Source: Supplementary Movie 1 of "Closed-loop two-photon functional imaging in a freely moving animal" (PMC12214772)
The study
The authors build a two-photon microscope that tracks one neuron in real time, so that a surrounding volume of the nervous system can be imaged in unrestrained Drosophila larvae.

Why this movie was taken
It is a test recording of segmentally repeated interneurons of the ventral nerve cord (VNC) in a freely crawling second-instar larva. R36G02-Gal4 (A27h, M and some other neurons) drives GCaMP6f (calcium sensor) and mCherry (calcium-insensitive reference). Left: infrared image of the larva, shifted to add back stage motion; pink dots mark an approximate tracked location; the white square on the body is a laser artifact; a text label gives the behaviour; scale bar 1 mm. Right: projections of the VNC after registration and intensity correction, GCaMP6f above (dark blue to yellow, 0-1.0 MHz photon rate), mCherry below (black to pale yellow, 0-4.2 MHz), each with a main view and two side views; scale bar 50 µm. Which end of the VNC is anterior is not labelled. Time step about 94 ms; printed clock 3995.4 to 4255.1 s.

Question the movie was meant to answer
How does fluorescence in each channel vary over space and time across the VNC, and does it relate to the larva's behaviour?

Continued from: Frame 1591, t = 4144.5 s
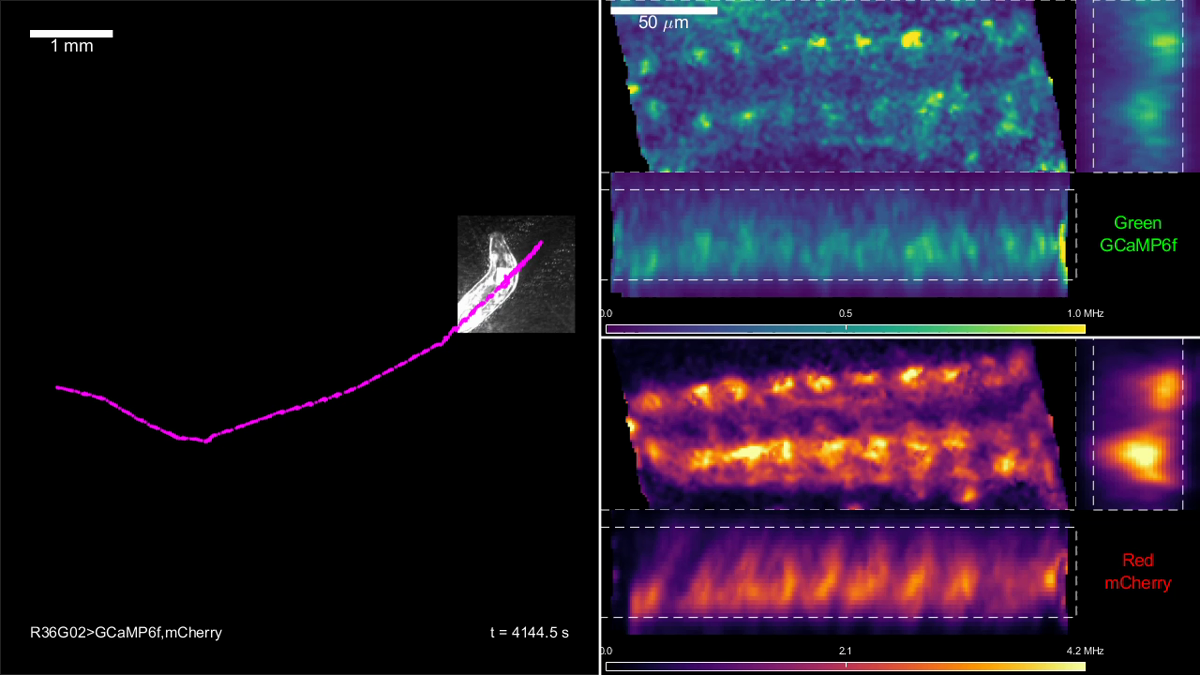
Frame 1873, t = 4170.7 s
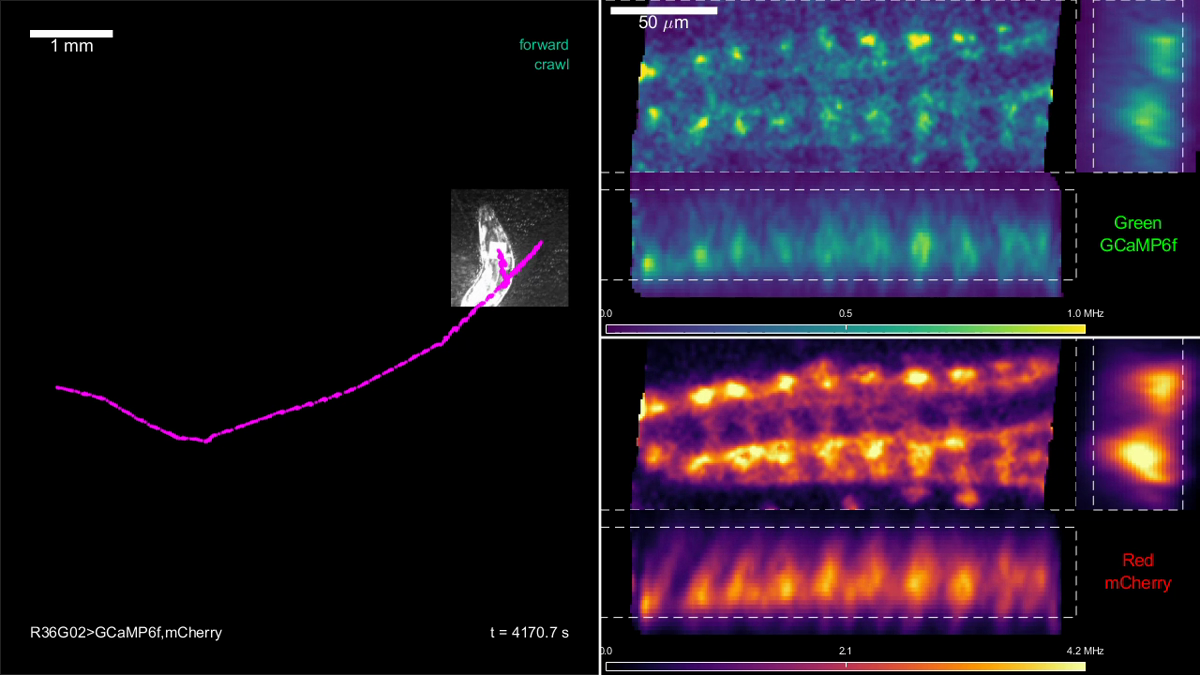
The larva completes its turn and restarts forward crawling, and the R36G02 interneurons return to tail-to-head waves. During the bend no wave runs; only a brief anterior rise appears at 4147.2 s, as the head draws in, and it does not travel. At about 4151 s, as the head straightens, calcium lights the posterior rungs, then steps forward and is beyond mid-cord by 4153.7 s. Forward crawl is scored only from 4153.3 s, so the circuit restarts about 2 s before the label. A second wave crosses mid-cord at 4157.8 s.

At 4162.2 s scoring lapses, the head is short and blunt, and the cord stays quiet until rungs reappear at about 4165.3 s, again just before forward crawl is scored. That wave crosses at 4167.1 s, 9.3 s after the last, so about one cycle was skipped. By 4170.7 s calcium is moderate between waves. The rungs return with every forward wave after being weak in backing, probably including A27h, while mCherry changes little. The waves are now slow, taking about 2.6 s for four to five segments and coming 5.5 s apart when not interrupted. The larva gains only about 0.3 mm on its new heading, its body still curved.

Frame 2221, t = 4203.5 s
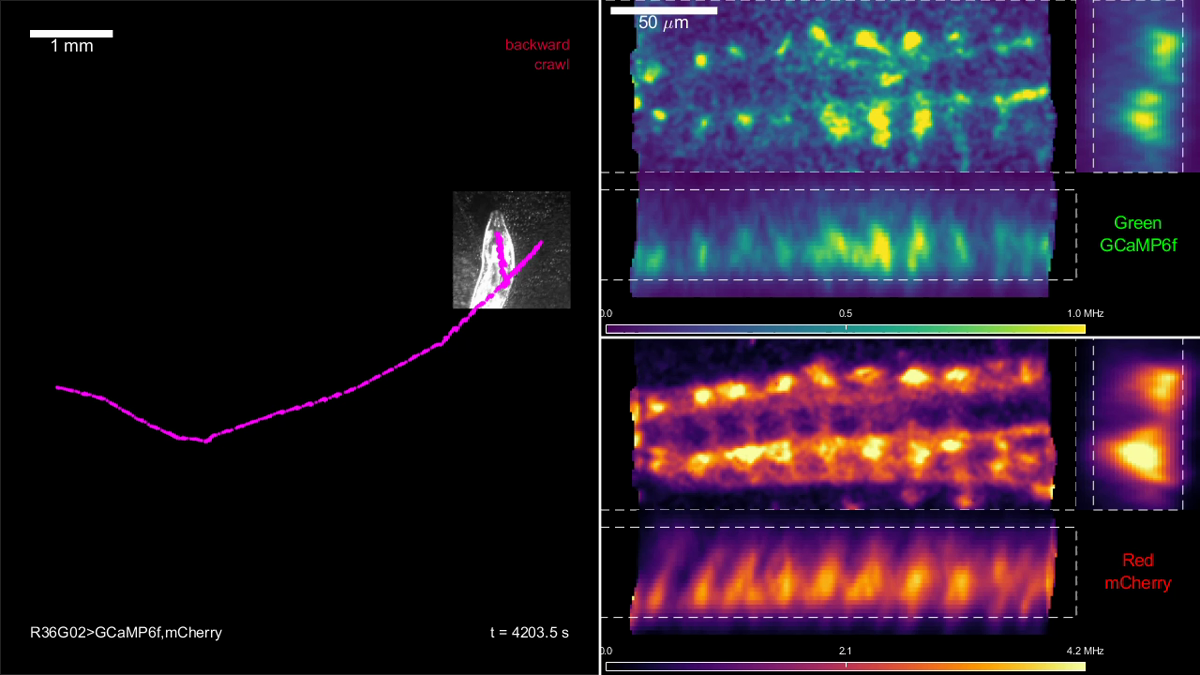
The larva's forward crawl fails and turns into backing, and the switch is visible in the cord as a forward wave that dies halfway. Two slow tail-to-head waves cross the R36G02 interneurons at 4172.6 and 4178.6 s, with a gain of only about 0.2 mm. After scoring lapses at 4183.2 s, a third lights the posterior rungs at 4186.0 s and reaches mid-cord at 4187 s, but fades there by 4188.4 s without reaching the anterior segments. Backward crawl is scored from 4187.9 s. At 4189.3 s calcium rises at the anterior instead and runs toward the tail, crossing mid-cord at 4191.7 s, with a second head-to-tail wave at 4198.2 s and a third just beyond mid-cord at 4203.5 s. The larva backs up about 0.2 mm.

mCherry stays steady, so both the failed wave and the new direction are calcium. Probably the command to reverse stops the forward wave before backward waves begin, about 1.5 s later. The backward waves again favour the outer cell bodies, one row and its longitudinal neurite, with weaker rungs. This recurrence supports a backward-active population, probably M or other cells, though stronger mCherry in that row contributes to the asymmetry.

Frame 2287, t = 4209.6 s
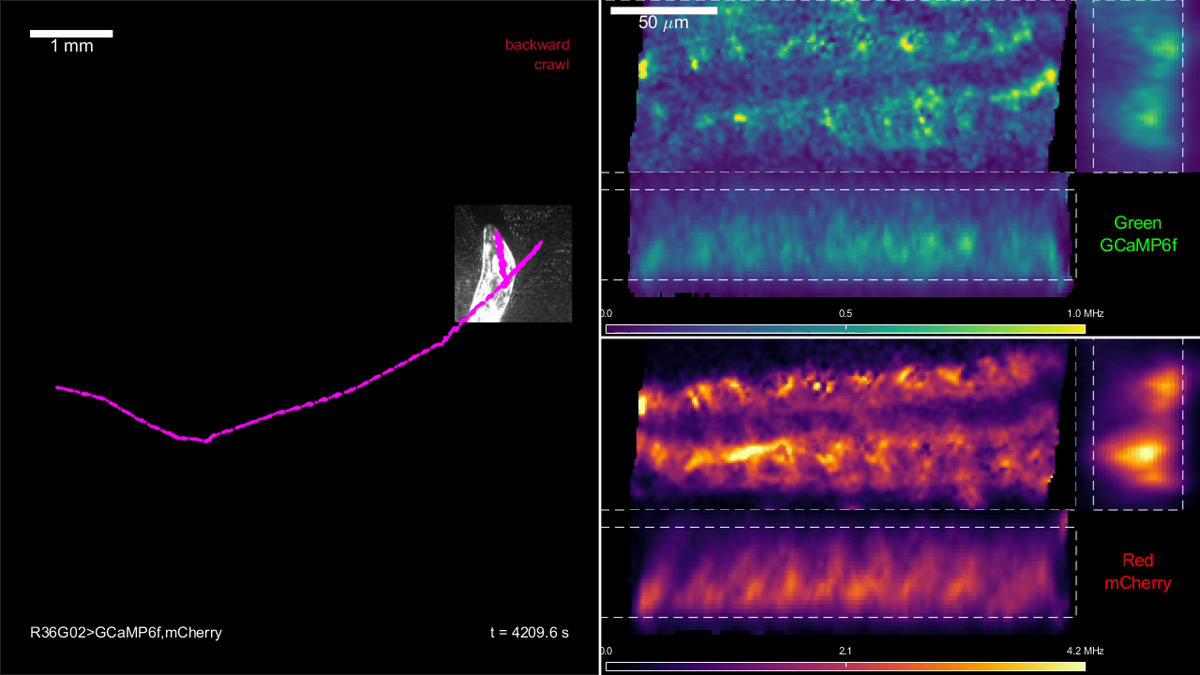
The next head-to-tail calcium wave runs through the R36G02 interneurons while the larva backs up, about 6 s after the one before. The elevated group lies just beyond mid-cord at 4203.5 s, has shifted about a segment by 4204.5 s and lies in the posterior half by 4205.4 s, roughly three segments in 2 s. It is stronger in one row, though both rows take part. mCherry keeps its pattern, so this is calcium. The order is the one expected for backing, probably carried by M or other labelled cells.

By 4206.8 s the wave has faded to modest calcium. One cluster beyond mid-cord then brightens without travelling, but its mCherry brightens too, so a new wave is uncertain. The larva retreats about 0.2 mm and begins to curve at 4209.6 s, when both channels blur and dim together, so poor motion correction prevents reading that drop as quiet.

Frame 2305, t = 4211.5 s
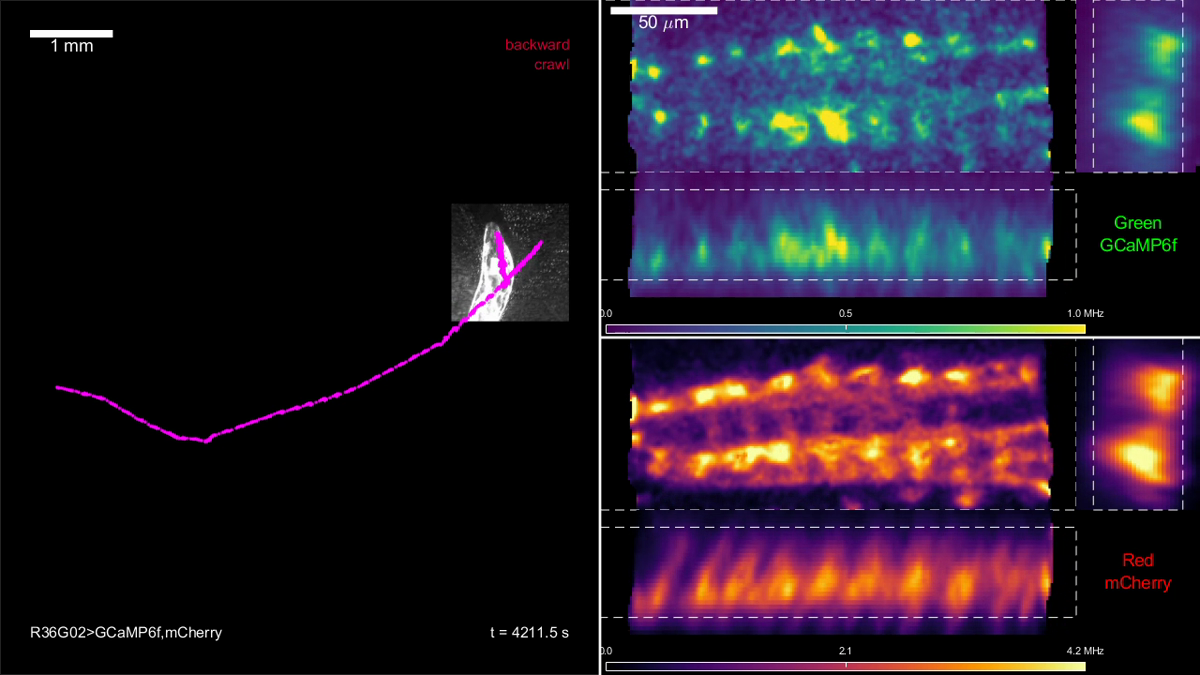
Another head-to-tail calcium wave passes through the R36G02 interneurons as the larva keeps backing, about 7 s after the previous one crossed the same region. At 4210.1 s the most active segments lie just beyond mid-cord, on the side of the probable head. By 4210.5 s the next segment toward the tail has joined, by 4211.0 s it is the strongest, and by 4211.5 s activity has stepped on again while the first segments dim. That is about two segments in 1.4 s, close to the earlier wave's speed. mCherry recovers from the blur but its bright clusters stay in place, so the moving rise is calcium.

The wave is again stronger in one row. Across the backward waves the two rows peak almost together, so the difference is one of size and not of timing. The longitudinal neurite toward the anterior fades in GCaMP6f but not in mCherry. This repeat strengthens the case for a backward-active population, probably M or other labelled cells. The larva hardly moves during these steps, its body still curved, which fits retreat coming mainly after a wave has crossed mid-cord.

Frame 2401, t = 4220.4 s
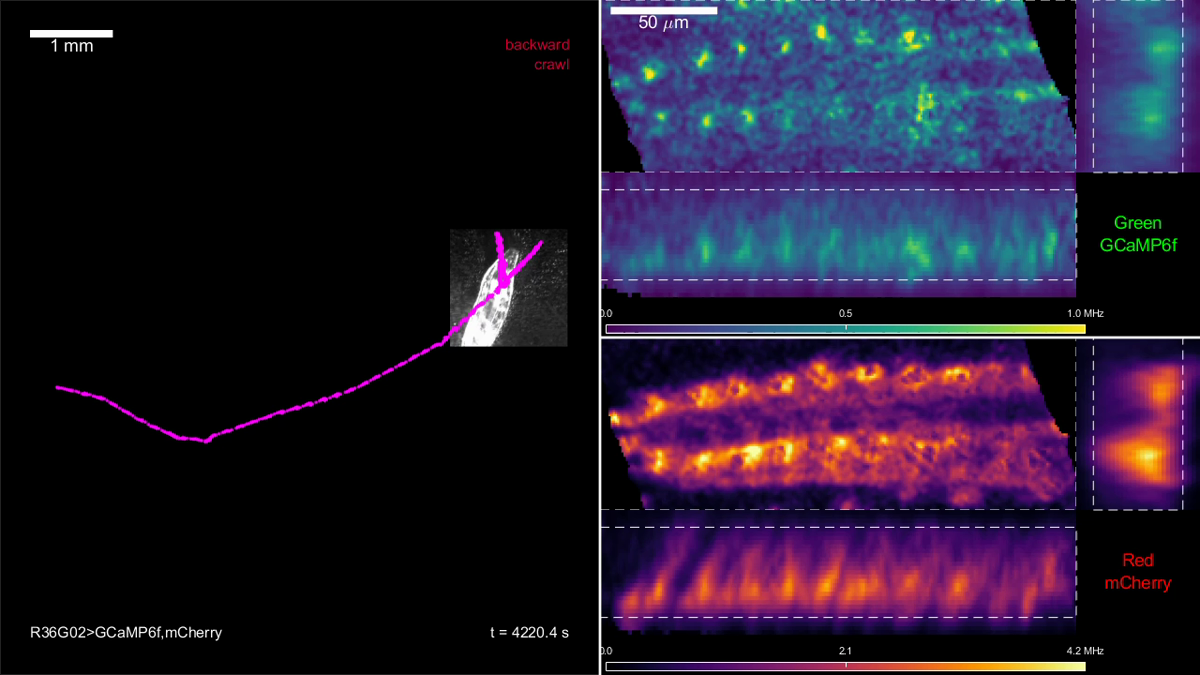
The backward motor program is now cycling: successive head-to-tail calcium waves run through the R36G02 interneurons while the larva backs up about 0.3 mm. The wave from the last note reaches the probable posterior third by 4212.9 s, now bright in both rows, and has faded by 4214.3 s. At 4215.7 s calcium rises in several anterior segments and the longitudinal neurite, even though mCherry is dimmer and distorted there. By 4217.6 s activity lies three to four segments nearer the tail, a speed like the earlier waves, and by 4219.0 s it has faded.

At 4220.4 s one segment beyond mid-cord brightens on one side, perhaps the next wave; poor motion correction, shown by ring-like gaps in the mCherry clusters, makes this uncertain. If real, waves start about 5 s apart.

The larva moves little between 4215.7 and 4217.6 s and retreats more after the waves reach the posterior half. This hints at one wave per backward stride, probably carried by M or other cells.

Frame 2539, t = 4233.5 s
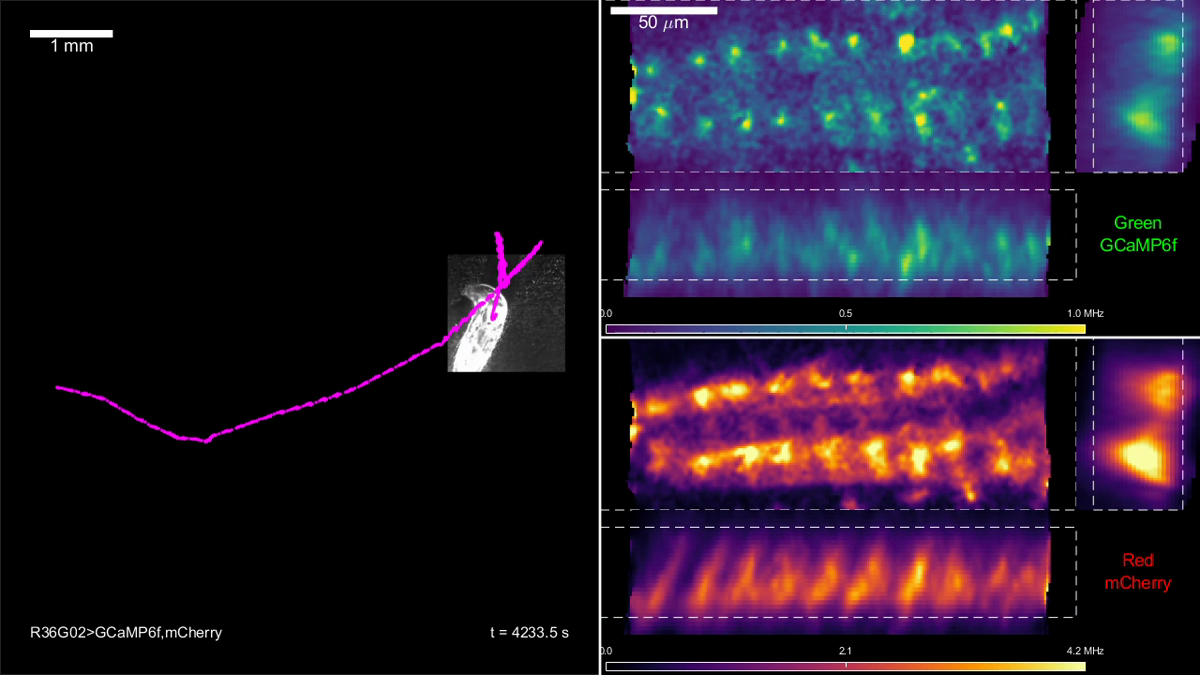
The backward motor program runs through two more cycles, then stops as the larva bends its head. Each is another head-to-tail calcium wave in the R36G02 interneurons, caught between mid-cord and the probable tail at 4222.7 and 4228.8 s. Both rows brighten, one more strongly. By 4224.6 and 4231.2 s the waves have passed and GCaMP6f has fallen while mCherry stays bright, so the fading is loss of calcium. The first peak lies about two segments tailward of the 4220.4 s bright spot, confirming that spot as a wave's start.

The waves are about 6 s apart, close to the earlier interval. mCherry degrades roughly 2 s before each peak, at 4220.4 and 4227.0 s, probably because the cord moves most around that stride phase. Retreat is slow as each wave crosses mid-cord and fastest about 2 s later, so there is one wave and one backward step per stride, about 0.3 mm in all.

By 4233.5 s the head is sharply bent and no behaviour is scored. Calcium is modest and no further wave has started, probably because wave drive has stopped; the brightest cluster is also bright in mCherry.

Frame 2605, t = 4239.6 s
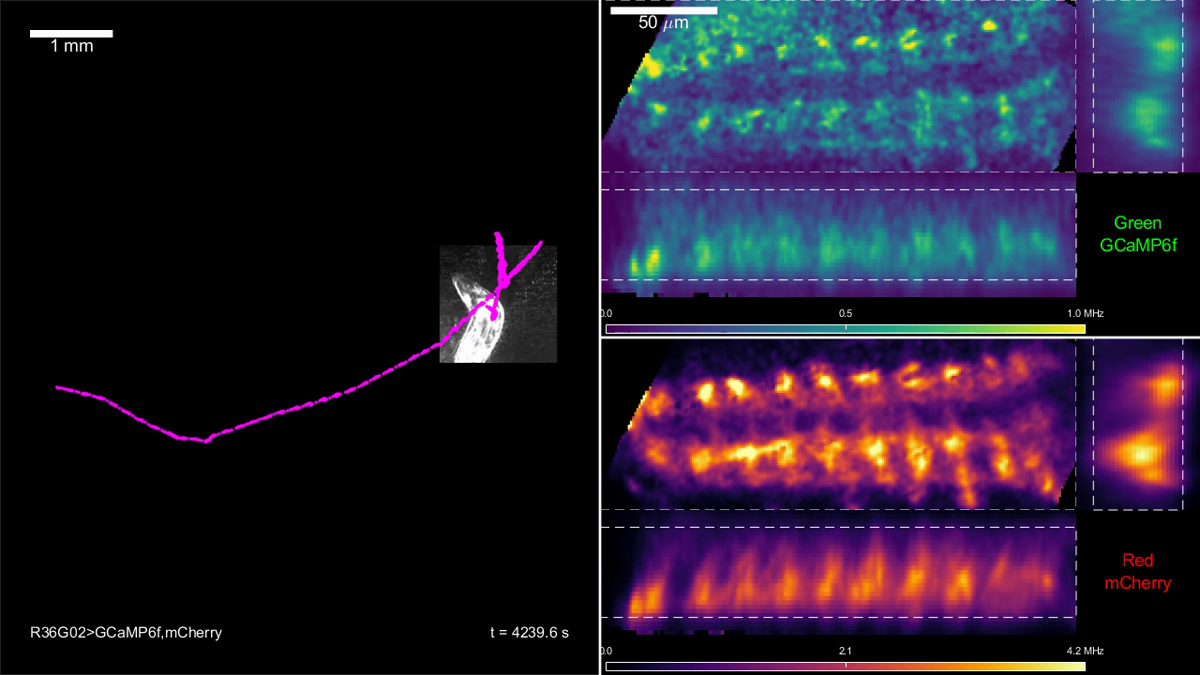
The larva holds its head bend, and the wave-generating circuit stays suspended. For 6 s its head folds back and reaches out to the same side while its rear stays almost in place and no behaviour is scored, as in a head cast before a new heading is chosen. The R36G02 interneurons show only modest calcium on the segmental clusters, with no posterior rungs and no peak stepping along the cord. About 8 s have now passed without a wave, longer than any interval between the preceding backward waves. Not every bend does this: the briefer ones during forward crawling delayed the rhythm by about one cycle at most, so a held bend probably reflects a longer shutdown.

One cluster near the probable anterior, on one side, flickers repeatedly; it might serve the bend, but mCherry sometimes brightens there too, so calcium is uncertain. By 4239.6 s GCaMP6f is slightly higher and more diffuse along the cord without a leading segment, perhaps a small general rise in excitability or imperfect intensity correction. The bright probable posterior edge appears in both channels, so it does not show that forward waves have restarted.

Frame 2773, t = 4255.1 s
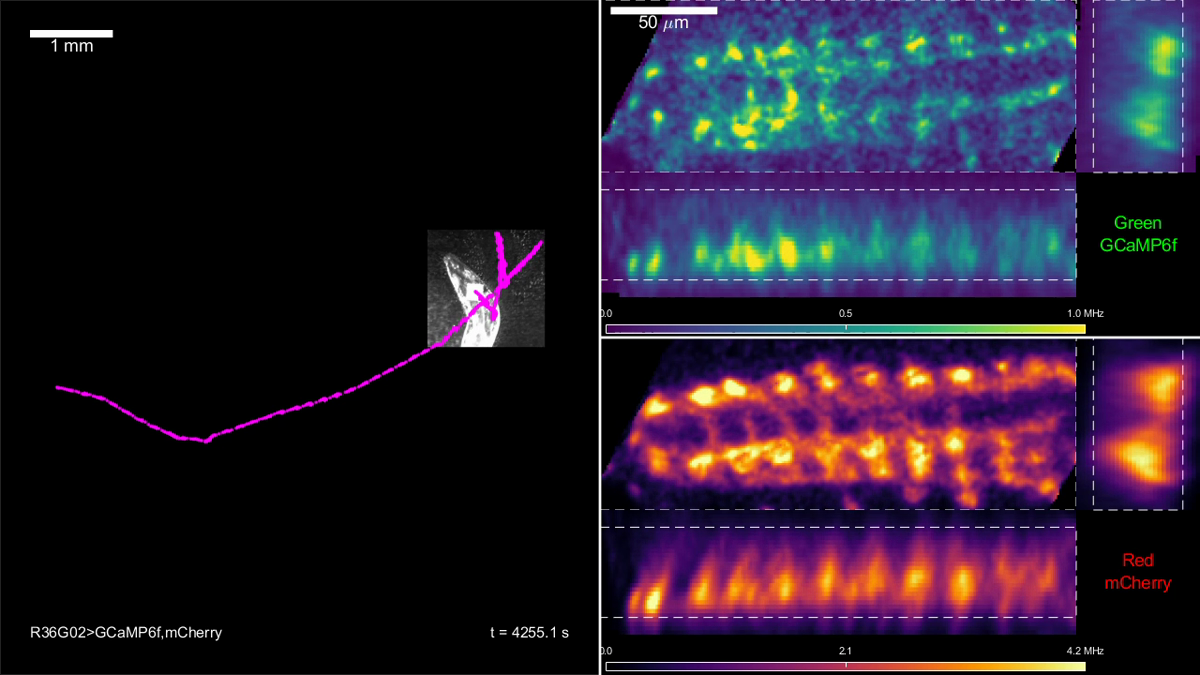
The larva leaves its head bend in halting steps, and the R36G02 interneurons send a tail-to-head wave each time forward crawling is attempted. Forward crawl is scored from 4239.9 s, and calcium lights a posterior rung at 4240.4 s, mid-cord at 4241.3 s and the anterior third by 4242.3 s. Scoring lapses at 4244.1 s, calcium is modest, and by 4247 s the head bends aside again without a wave, so wave drive engaged for one cycle and stopped. A second wave crosses mid-cord at 4249.6 s as crawling resumes, 8.5 s after the first. A third lights a posterior rung at 4254.0 s and spans several posterior segments by 4255.1 s. The head then points along the new heading, but scoring has just lapsed, so activity and the label do not match exactly.

mCherry clusters stay bright through these swings and show no moving peak, supporting calcium waves. Faint mCherry bridges link the posterior rows throughout, so the rungs are probably labelled neurites that brighten with calcium. The rungs' return with the first forward wave again separates this pattern from backing. The total advance is only about 0.2 mm, so single isolated waves move the larva little.

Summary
R36G02 labels interneurons repeated in each VNC segment, including A27h, known from other work as a forward-active premotor cell. In this larva they carry a travelling calcium wave with almost every stride, and its direction follows the crawl. During forward crawling nearly 50 waves run from the tapered, posterior end to the anterior (3997.3-3998.2, 4076.0-4077.9 s), lighting neurites that link the two rows as rungs. During backing (4115-4141, 4188-4232 s) 11 waves run the other way (4115.3-4117.7, 4210.1-4212.9 s), strongest in outer cell bodies and with weak rungs. Advance or retreat comes in one step per wave. Waves stop in pauses (4013-4022, 4110-4115 s) and held head bends (4141-4151, 4232-4240 s), but brief bends (4027, 4069 s) delay them by about one cycle at most. At 4186-4188 s a forward wave dies at mid-cord and backward waves follow. The forward rhythm slows from one wave per 2 s to one per 5.5 s or more. mCherry shows no travelling wave.

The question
Answered for this larva. mCherry keeps a stable segmental pattern apart from motion-linked dimming and edge artifacts, whereas GCaMP6f varies about 28% over time along the cord. In a companion larva with calcium-insensitive GFP that variation is about 6%, with no travelling peak. So the moving signal is calcium. It relates to behaviour in direction, timing and pattern: tail-to-head waves with rungs in forward crawling, head-to-tail waves with outer cell bodies in backing, no waves in pauses or held bends. The match with the label is close but not exact: forward waves can start up to about 2 s before scoring (4151 s), and one starts as scoring lapses (4254.0 s). The anterior end is not labelled here, but the taper and a companion stride-averaged movie agree on it. The fastest waves span only two or three samples about 0.5 s apart. Single-cell identity is not resolved, and edges and blurred moments (4209.6, 4220.4 s) are unreliable.

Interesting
1. Forward waves brighten the neurites crossing the midline and the inner and outer cell bodies alike; backward waves favour outer cell bodies, with a smaller posterior rung signal. A27h probably supplies the forward rungs, while M (A19f), reported to be active in both directions, or other cells carry backward waves. Backward waves are larger in one row, but several forward waves (4152.3, 4167.1 s) are too, and mCherry is stronger there, so this asymmetry is not specific to backing. The contrast in pattern is fairly secure, the identities are not. Test: image A27h and M separately with split-Gal4 lines, and silence each.

2. A forward wave stops at mid-cord at about 4188 s, and the first backward wave enters from the anterior roughly 1.5 s later. A descending backward command may halt forward waves before starting its own. It is a single clear case. Test: activate the backward-command MDN neurons at different wave phases and see whether forward waves die in place.

3. Between about 4005 and 4180 s the interval between forward waves rises from 1.8 to 5.5-6 s, and the time to cross four to five segments from about 0.5 to 2.6 s. Freely crawling larvae are reported to change frequency mostly through the gap between waves [PMC10409504], so the slower travel is notable. Falling drive, fatigue or long laser exposure could cause it; this movie cannot tell. Calcium levels in held bends and pauses are similar, so a distinct deeper quiet in pauses is not supported. Test: repeat at lower laser power and after rest, with temperature held constant.

